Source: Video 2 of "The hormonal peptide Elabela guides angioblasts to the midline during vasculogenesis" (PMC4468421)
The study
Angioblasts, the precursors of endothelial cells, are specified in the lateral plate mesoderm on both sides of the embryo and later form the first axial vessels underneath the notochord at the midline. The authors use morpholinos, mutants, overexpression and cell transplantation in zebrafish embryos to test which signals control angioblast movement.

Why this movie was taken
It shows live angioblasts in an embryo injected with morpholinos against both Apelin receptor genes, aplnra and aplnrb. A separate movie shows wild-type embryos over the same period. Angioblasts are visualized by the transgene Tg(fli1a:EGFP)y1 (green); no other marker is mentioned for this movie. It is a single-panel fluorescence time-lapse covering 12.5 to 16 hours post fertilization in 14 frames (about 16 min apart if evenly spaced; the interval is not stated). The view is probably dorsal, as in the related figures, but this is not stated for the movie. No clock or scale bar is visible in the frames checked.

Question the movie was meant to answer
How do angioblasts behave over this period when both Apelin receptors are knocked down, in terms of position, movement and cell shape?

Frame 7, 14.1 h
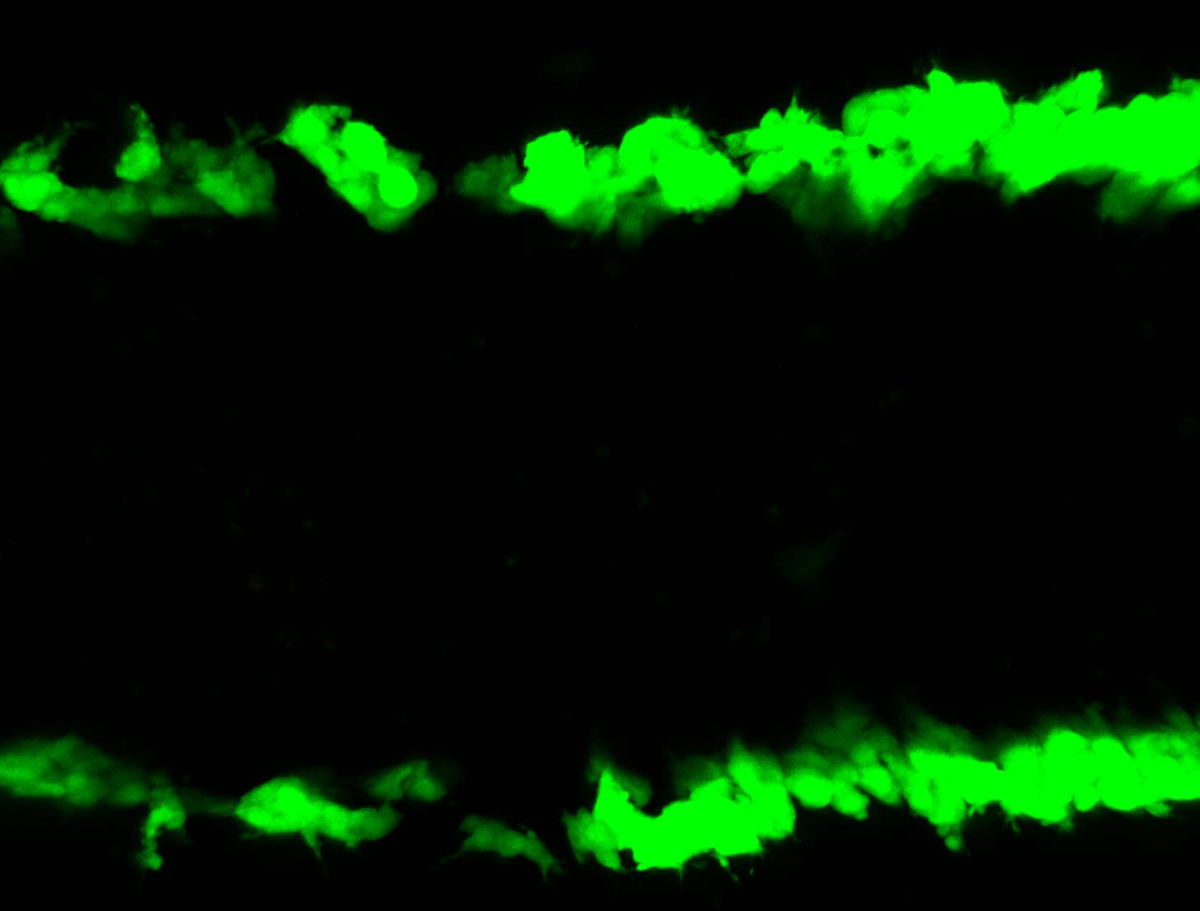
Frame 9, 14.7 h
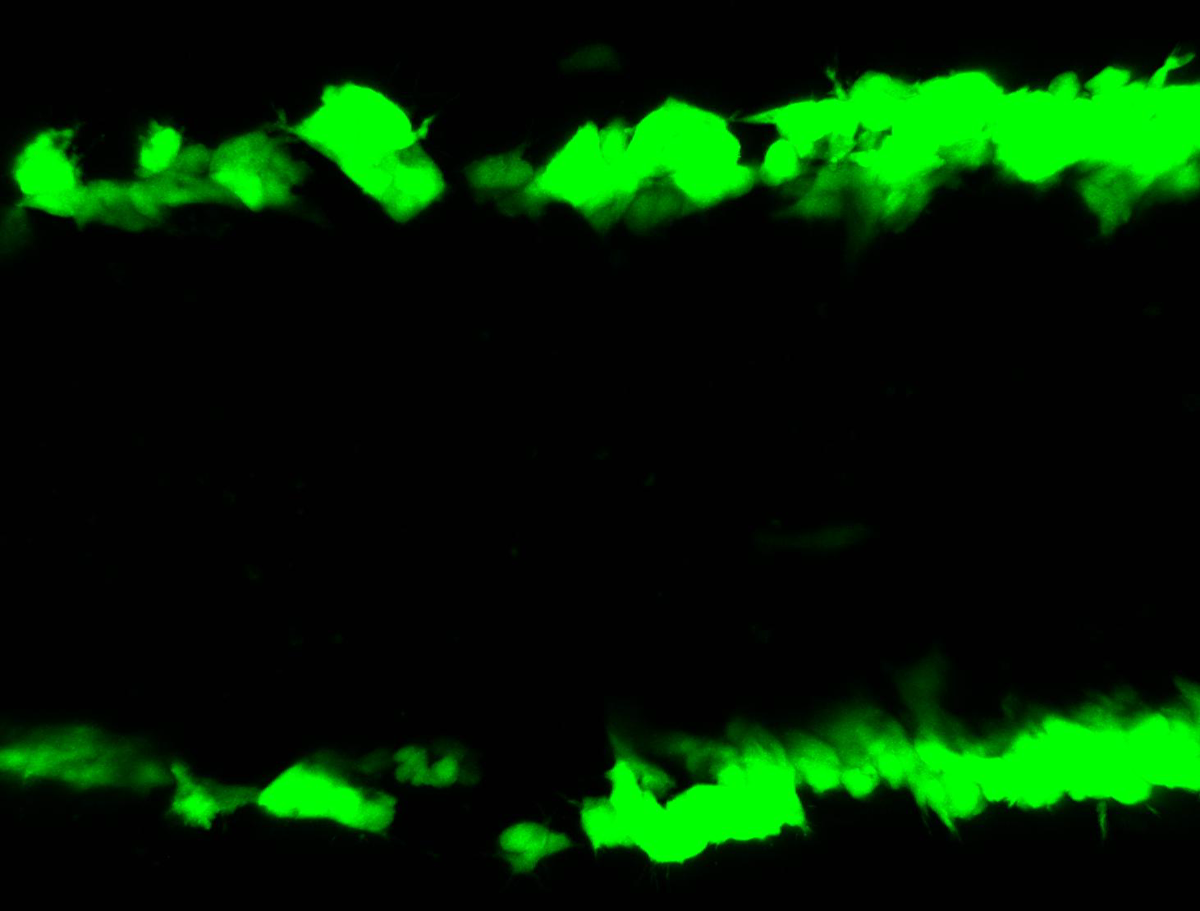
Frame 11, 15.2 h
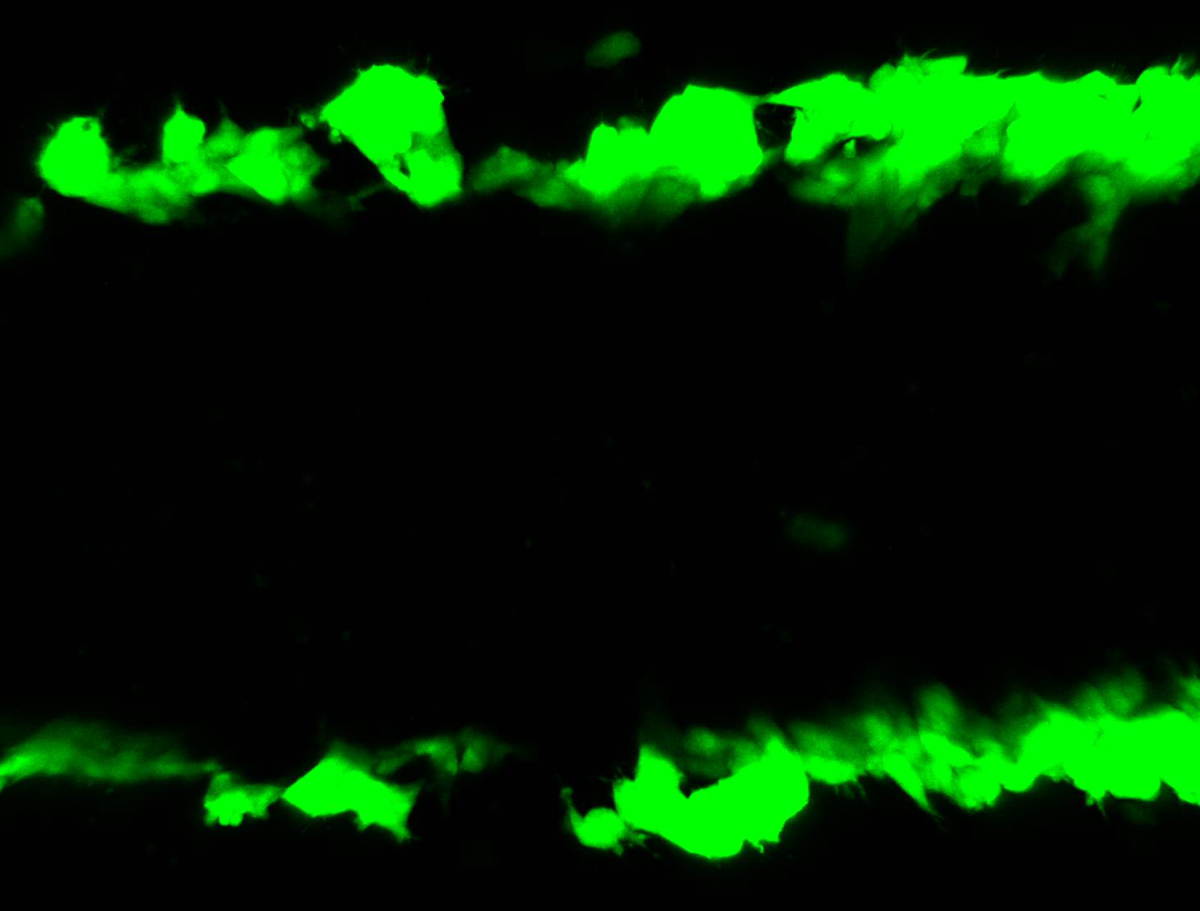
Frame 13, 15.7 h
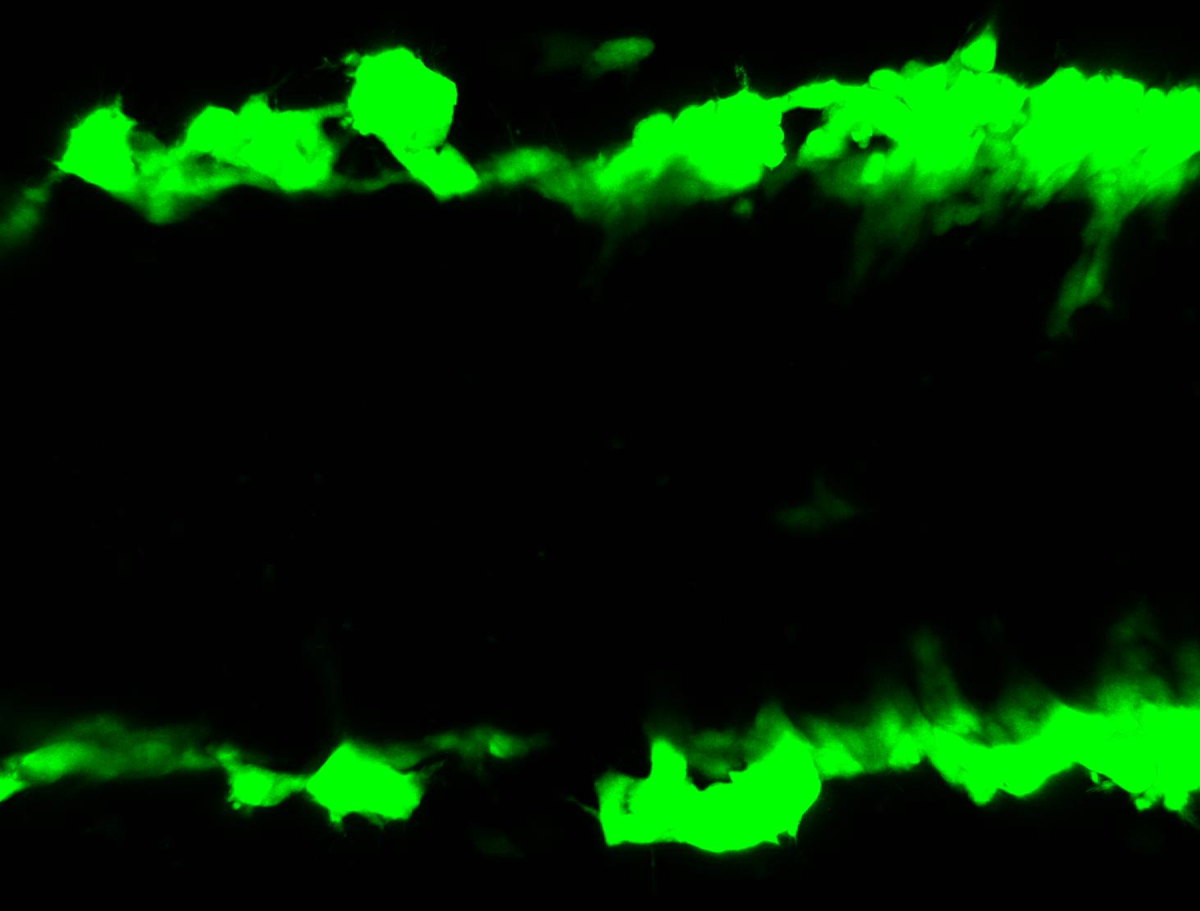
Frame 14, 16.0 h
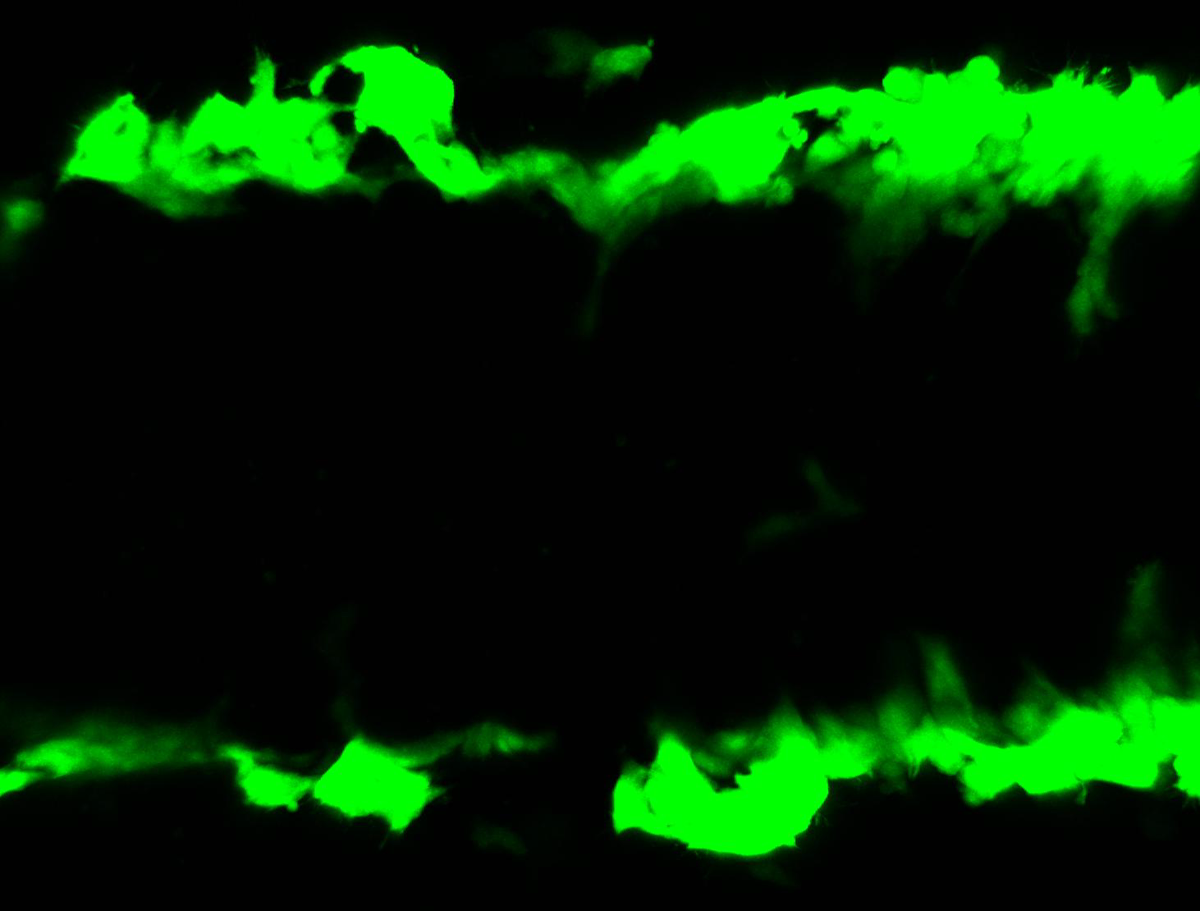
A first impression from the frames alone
Late, widespread medial reaching at several sites while most cell bodies stay behind: a delay, or uncoupled probing and translocation. Seen: from about 14.9 h medial processes lengthen at separate sites on both sides. By 16.0 h the longest span a large part of the distance to the midline, yet most labelled mass stays in the stripes. One branched process thickens beyond its stalk and then stops advancing. Inference: the cells can still polarise medially with both receptors targeted, and the late onset on both sides suggests either delayed migration or a second medial cue arriving later. Alternatively, bodies are held back by contacts with neighbours while tips keep advancing. The movie ends before these can be separated.

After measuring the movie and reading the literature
A few vessel precursors still reach inward, late
In one zebrafish embryo with both Apelin receptors knocked down, most blood-vessel precursors stay at the sides, but extensions grow towards the middle at six places (two filling strongly with labelled material), mostly after about 14.4 hours, and one cell had already left early.

The test that would decide the matter, whether nuclei follow the processes, cannot be run: this is one morphant embryo, without nuclear label, ending at 16 h. Nor can residual receptor be told from true receptor independence.

What is seen is narrower than the title suggests. Most angioblasts stay in two lateral stripes. Late medial extensions are real and occur on both sides, the three longest covering about half the distance inward. The movie brightens 2.4-fold, so I normalised for brightness and measured label beyond a line that moves with each stripe. Of six extending sites, two fill strongly: upper right, 10k to 199k, and lower right, 8k to 165k. The other four do not: one goes out, back and out again, one shows no net rise, one appears only in the last half hour and one stays tiny. An upper stretch without an extension gives nothing; a lower one contains only a separate midline cell. At two dim sites the onset depends on threshold.

This test also cuts against my own first reading. With a fixed line, label at the upper right seemed to move steadily outward (0.20 to 0.51). Relative to the stripe, the outer share falls, then rises (0.37, 0.28, 0.23, 0.31, 0.43). The growth in label holds; steady movement of a body does not follow. The reported halt is one frame interval.

One event argues against a purely late onset. A dim cell buds from the lower stripe at about 12.8-13.3 h, is free at 13.6 h and travels roughly three quarters of the way to the middle. It is one cell, linked by eye across sparse frames.

Both wild-type movies show early mass migration; in one, 41% of labelled area is near the midline by frame 5. The most likely account is sparse, staggered residual migration through incomplete knockdown (about 50%). Uncoupled probing, with bodies held back, remains a serious rival (about 25%), since four of six sites do not fill and none delivers a cell to the midline by 16 h.

The paper already reports filopodia and partial motility in this movie, 9.4% of transplanted double-knockdown cells at the midline and graded mutant severity. Its 17 hpf image shows no obvious catch-up. The nearest later paper opened, PMC8863375, reports delayed or slowed angioblast migration under other perturbations. Left as new are timing, filling at two sites and one early cell: a modest new case of a known kind.

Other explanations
(a) Uncoupled probing, bodies held by neighbours: about 25% as the main account. For: 4 of 6 sites without sustained strong filling; the lower-middle site retracts and re-extends. Against: 2 of 6 sites fill strongly, 1 whole cell left. Filling could still be a widened process, so it is not excluded even there.
(b) A later second cue: about 8%. For: most sites grow in the last 1.5 h. Against: the early cell at 12.8-13.6 h and staggered onsets. No cue was tested. Vegf loss does not impair migration when Aplnr is intact, which does not test Vegf without Aplnr.
(c) Space opening as somites mature: about 10%. For: published timing mechanism. Against: neither somites nor notochord are visible, so untested.
(d) Display or brightness: about 7%. Brightness rises 2.4-fold. Against: normalised filling at 2 sites with an empty upper control. May explain part of the upper-gap and lower-sparse onset.

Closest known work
NEAREST: PMC4468421 (opened, source). Same: filopodia and partial motility in this movie, and a minority of double-knockdown donor cells at the midline. Left as new: only the timing, the site-by-site filling (2 of 6) and the single early cell.
PMC8863375 (opened in passages): delayed angioblast migration after retinoic acid loss; slowed but eventually convergent migration in noto morphants. Same: late arrival when a cue or its timing is disturbed. Differs: no Aplnr knockdown data and no protrusion analysis in the passages read.
PMC4895482 (opened in passages): Aplnr and endothelial polarity at 72 hpf; different process.
PMC11441982 (opened in passages): akt mutants, angioblast homing preserved; different pathway.
PMC6453981 (keyword search of the text gave no match; abstract read): sec14l3 and angioblast migration via Vegf receptor 2.
PMC9473572, PMC5679751 (not opened, abstracts only): Toddler in gastrulation mesoderm.

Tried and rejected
Steady distal movement of label at the upper right: withdrawn, true for a fixed line but not relative to the stripe. Filling as a general rule: rejected, 2 of 6 sites. Simultaneous onset at 14.9 h: rejected. Brightness as sole cause: rejected at the two filling sites, not at the two dim ones. Drift as sole cause: rejected for the longest tips. Stripe centroid narrowing (638 px at f4, 615 px at f14): unused, biased by saturation. Speeds in micrometres: not given, no scale bar. Division of the midline cell (round f10, two objects f14): not claimed, no nuclei.

